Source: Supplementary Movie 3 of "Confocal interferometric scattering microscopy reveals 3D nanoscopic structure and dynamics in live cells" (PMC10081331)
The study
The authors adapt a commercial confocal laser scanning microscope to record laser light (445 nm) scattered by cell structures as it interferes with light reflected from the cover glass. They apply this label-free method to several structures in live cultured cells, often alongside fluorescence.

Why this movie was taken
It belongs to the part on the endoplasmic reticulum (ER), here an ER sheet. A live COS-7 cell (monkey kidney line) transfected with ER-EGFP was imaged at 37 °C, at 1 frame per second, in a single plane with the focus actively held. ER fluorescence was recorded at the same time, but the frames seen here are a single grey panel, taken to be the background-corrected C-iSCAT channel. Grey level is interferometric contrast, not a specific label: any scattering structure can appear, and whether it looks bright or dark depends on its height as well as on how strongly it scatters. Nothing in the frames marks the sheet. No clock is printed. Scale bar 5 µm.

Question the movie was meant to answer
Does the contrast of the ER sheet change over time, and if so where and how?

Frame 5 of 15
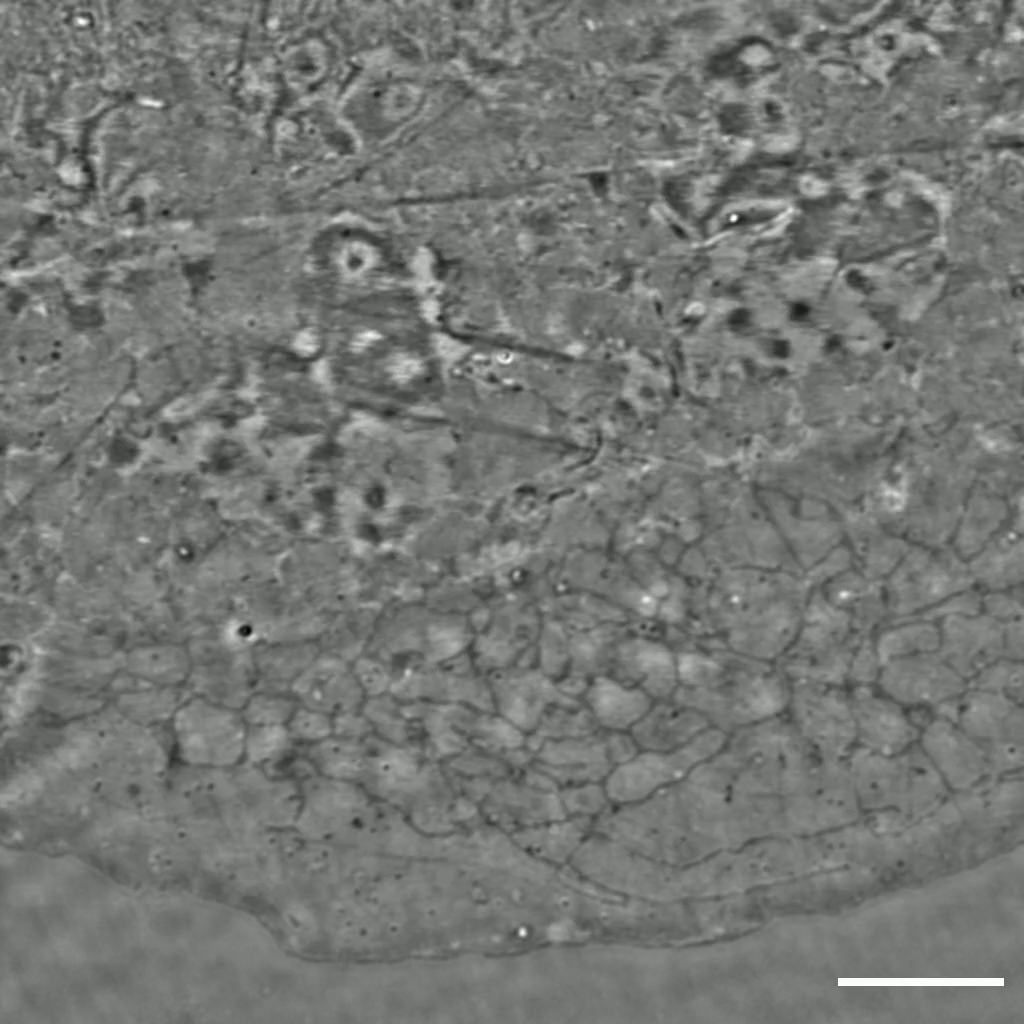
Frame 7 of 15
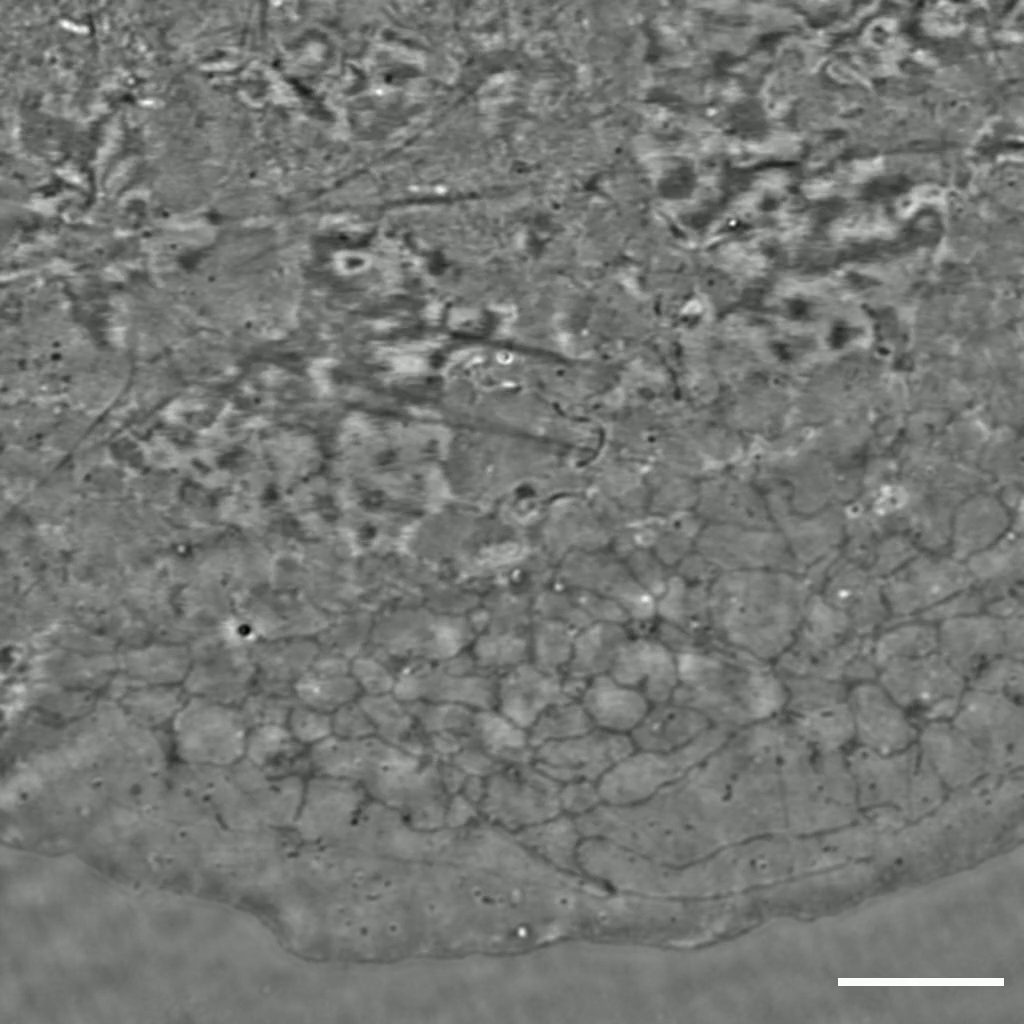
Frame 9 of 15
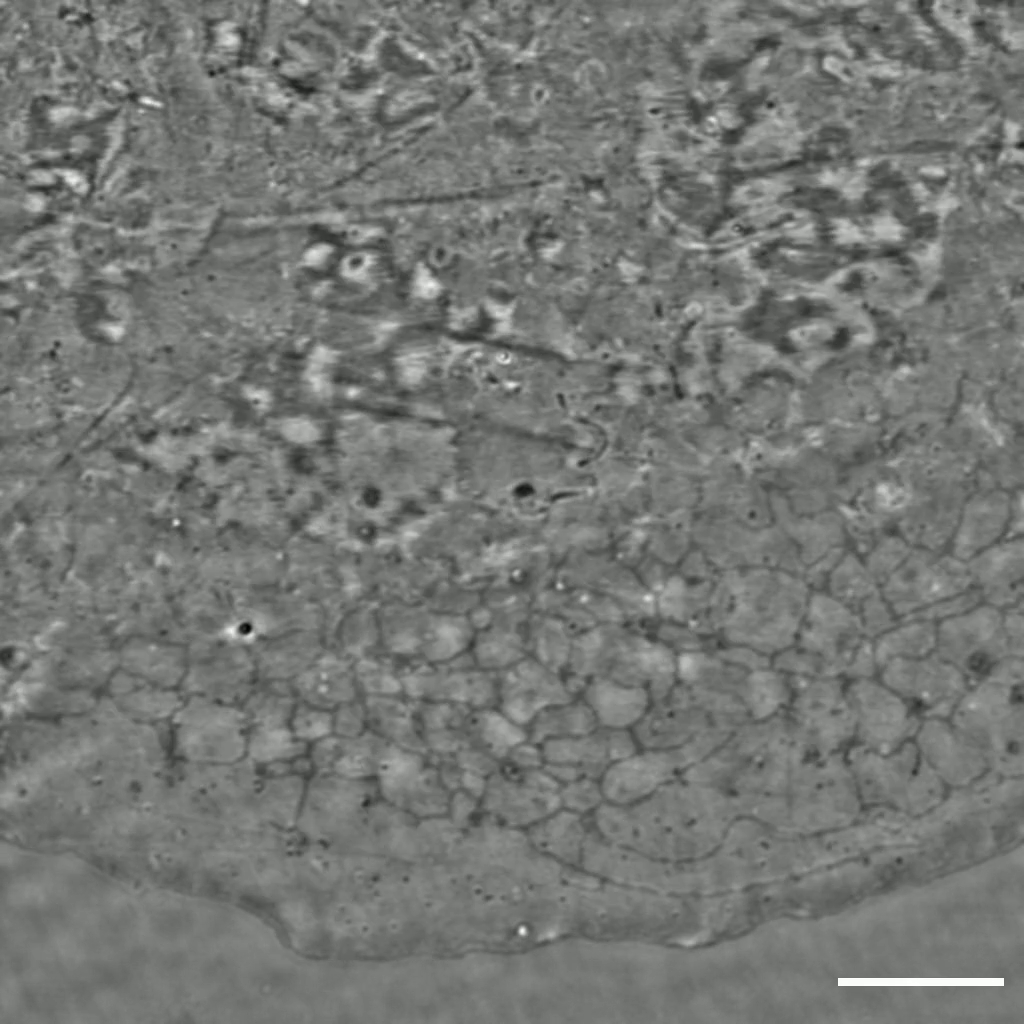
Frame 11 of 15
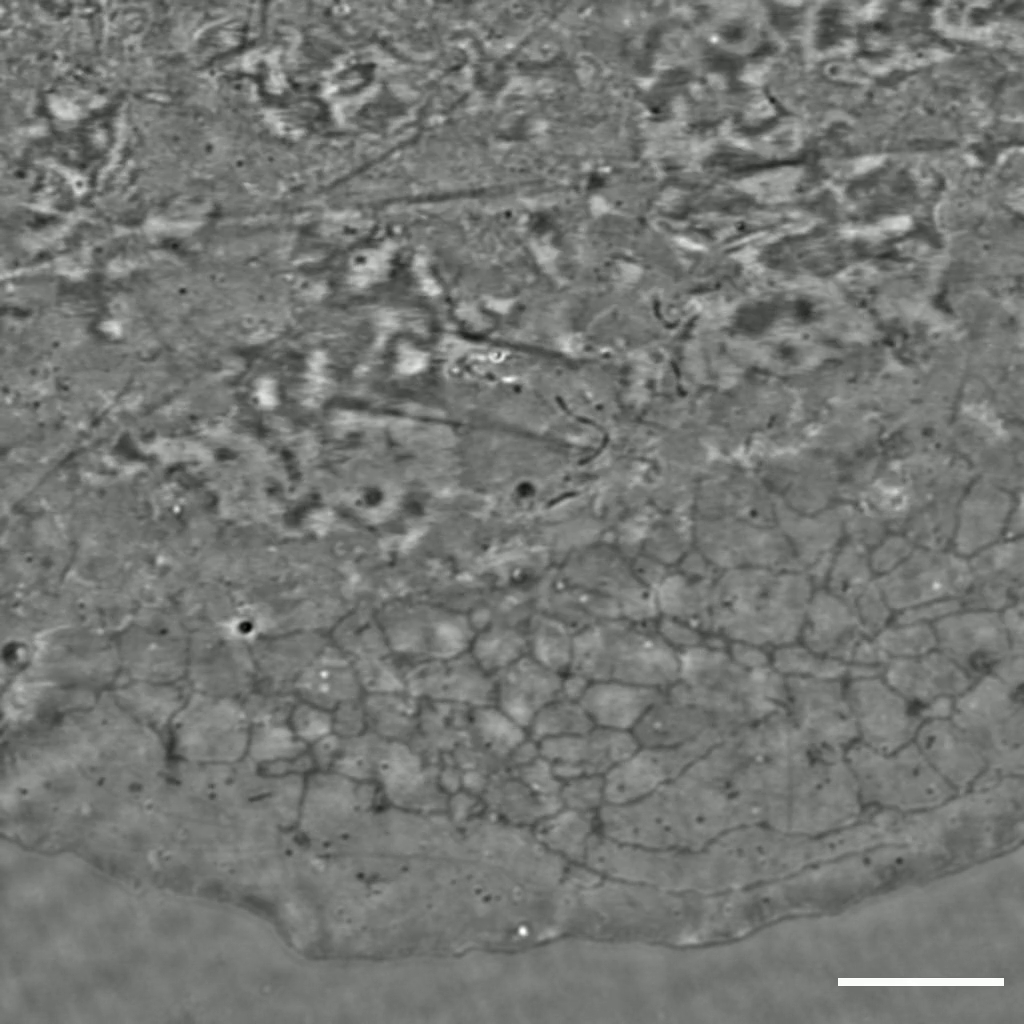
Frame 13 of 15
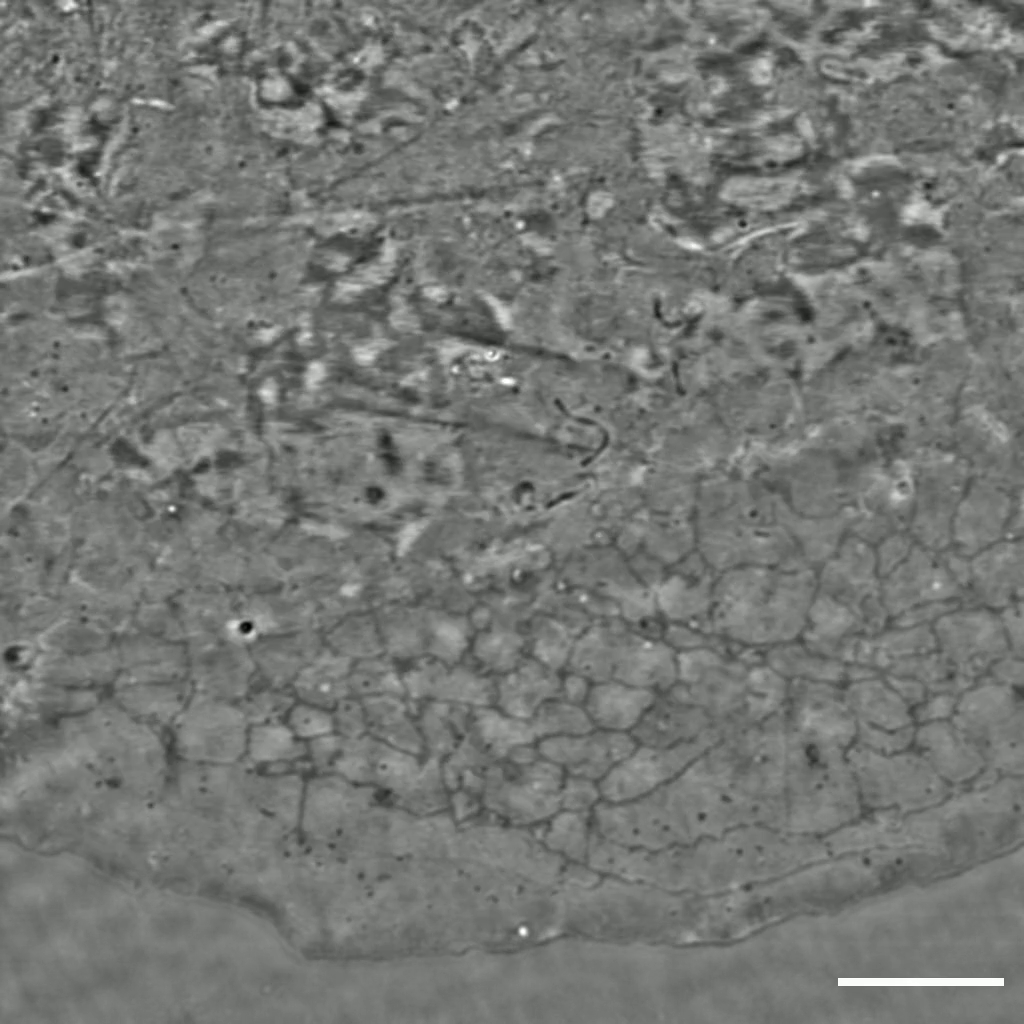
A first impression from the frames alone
Dark spots return to the same sites although the pattern between them is redrawn. Seen: spots about 1 µm apart appear in frame 5, merge into broad patches around frame 9, and reappear in frame 15. The notes measured over a third returning within about 0.3 µm, against less than a tenth expected by chance. Inference: the territory has a hidden fixed layout of attachments or held objects under moving membrane. Podosome-like contacts have similar sizes and also look dark in reflection, but normally last minutes, so membrane would have to mask and unmask them. Contacts between the ER and the plasma membrane are another possibility.

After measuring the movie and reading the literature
Dark spots on an ER sheet mostly linger
On one rippling sheet of endoplasmic reticulum filmed for 15 seconds, dark spots overlap after ten seconds about twice as often as chance, which slow fading and a few lasting spots can largely explain, with no clear sign that vanished spots come back to hidden fixed sites.

First, what could not be tested: there is one cell, one movie and 15 frames, no fluorescence frames, and no other opened movie with a comparable sheet (0 of 3). Minutes-long persistence and any marker for attachments are out of reach, and I did not measure how small a returning minority the test could detect.

The restless territory is a sheet of endoplasmic reticulum. Landmarks in Fig. 3g-k match the lower-left part of the movie by eye, and ER-EGFP is continuous over the dark spots at printed resolution. In C-iSCAT a sheet turns dark or bright as its height changes, so a dark spot need not be a separate object; that contrast means height here is the authors' assumption.

The overlap is real but smaller against chance than claimed. In the two web-side lobes, 20 of 56 dark spots in frame 5 have a spot within 0.3 µm in frame 15, against 16-19% by chance. Overlap declines with lag across all pairs.

'Return' is not supported as the main cause. On the web side, after at least two missing frames, a site is later dark with probability 0.154, against 0.161 at shifted places; simulated fixed blinking sites gave 0.325 against 0.13. Bright patches behave similarly.

Some results point the other way. Pooling all active areas, return is 0.208 against 0.175, and for the 5-15 pair 24 of 86 spots missing in frame 9 are dark in frame 15, against 16.6%. A loose detector gives small excesses in all four regions, and the tightest tolerance and widest filter do so on the web side (0.139 v 0.079; 0.143 v 0.126). After three missing frames the web-side values are mostly below null. A minority of returning sites is therefore not excluded.

Slow forgetting explains most of the overlap. Correlation falls in about seven seconds to a small offset. Random fields with that correlation reach the same ten-second overlap (0.32), but from a higher null (0.21 v 0.16), so they account for about two thirds of the excess.

A lasting minority exists: 27 dark and 25 bright blobs keep their sign for at least 11 of 15 frames in two lobes, and one round spot is dark in 15 of 15. The authors already map contrast inversions for this movie and describe motionless 'fluctuation nodes', which they attribute to cytoskeletal contact. That cause is untested; vesicles or plasma-membrane contacts remain possible, and podosome-like adhesions have only size in their favour.

I judge the observation partly confirmed, the masked-layout interpretation not supported, and the fixed sites already in the source paper.

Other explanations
1. Hidden fixed layout masked and unmasked by membrane. For: overlap twice chance; one clear returning example; small return excess in pooled areas. Against: no excess on the web side with the strict detector, where a fully fixed layout would show. As the main cause about 7%; for a minority of sites, mostly outside the web-side lobes, about 20%, since no detection limit was measured.
2. Static pins (cytoskeletal or ER-plasma membrane contacts) at a few lasting sites. For: 27 dark blobs held 11 or more frames in two lobes; frequently dark sites invert less than their region (1.65 v 2.16; 1.58 v 2.42); authors' 'fluctuation nodes'. Against: 25 equally held bright blobs; low inversion is partly implied by persistent darkness; no marker. About 45% for the minority; compatible with the best explanation.
3. Static vesicle or other object at or under the sheet. For: round spot (495,372) dark 15/15. Against: cannot be separated from height. About 30% for some spots.
4. Podosome-like adhesions. For: size only. Against: site is the ER sheet, bright counterparts, no marker. Under 3%.
5. Holes in the sheet. Against: EGFP continuous there at one time point and printed resolution. About 5%.
6. Drift, focus or display artefact. Against: drift corrected, steady grey level, web lag-1 correlation 0.87. About 3%.

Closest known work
PMC10081331 (source, opened) is nearest: same movie, oscillations and motionless nodes, attributed without a marker to cytoskeleton. Left as new: only the site-overlap and return statistics, which weaken the masked-layout idea; no new biology.
PMC6314542 (passages opened): live STED of COS-7 ER sheets; about half of 24 tracked nanoholes persist, half appear or vanish; more persist with Climp63 overexpression. Same: lasting and transient features in sheets. Differs: sub-diffraction holes, not relief about 0.8 µm apart.
PMC5069484 (passages opened): ER-plasma membrane junctions in RBL mast cells; immobile minima after store depletion and oscillating gap. Same: fixed contacts with changing gap. Differs: other cells, stimulated, marker-confirmed.
PMC5823543, PMC7387695 (search results only): ER-plasma membrane tethers.

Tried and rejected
All 210 ordered frame pairs with shift nulls; five regions including the ER web; random occupancy null, rejected as evidence for a fixed layout because persistence alone inflates it; bright mirror; hysteresis thresholds; synthetic fixed and new sites; tolerance, threshold and filter variation; correlation-matched surrogates (null mismatch noted). The single-pair 5-15 missing-then-dark counts were set aside on the web side for lack of power, shown by the simulation. Not run: detection limit for a small returning minority; surrogates matched also in null; other movies, since none opened has such a sheet.

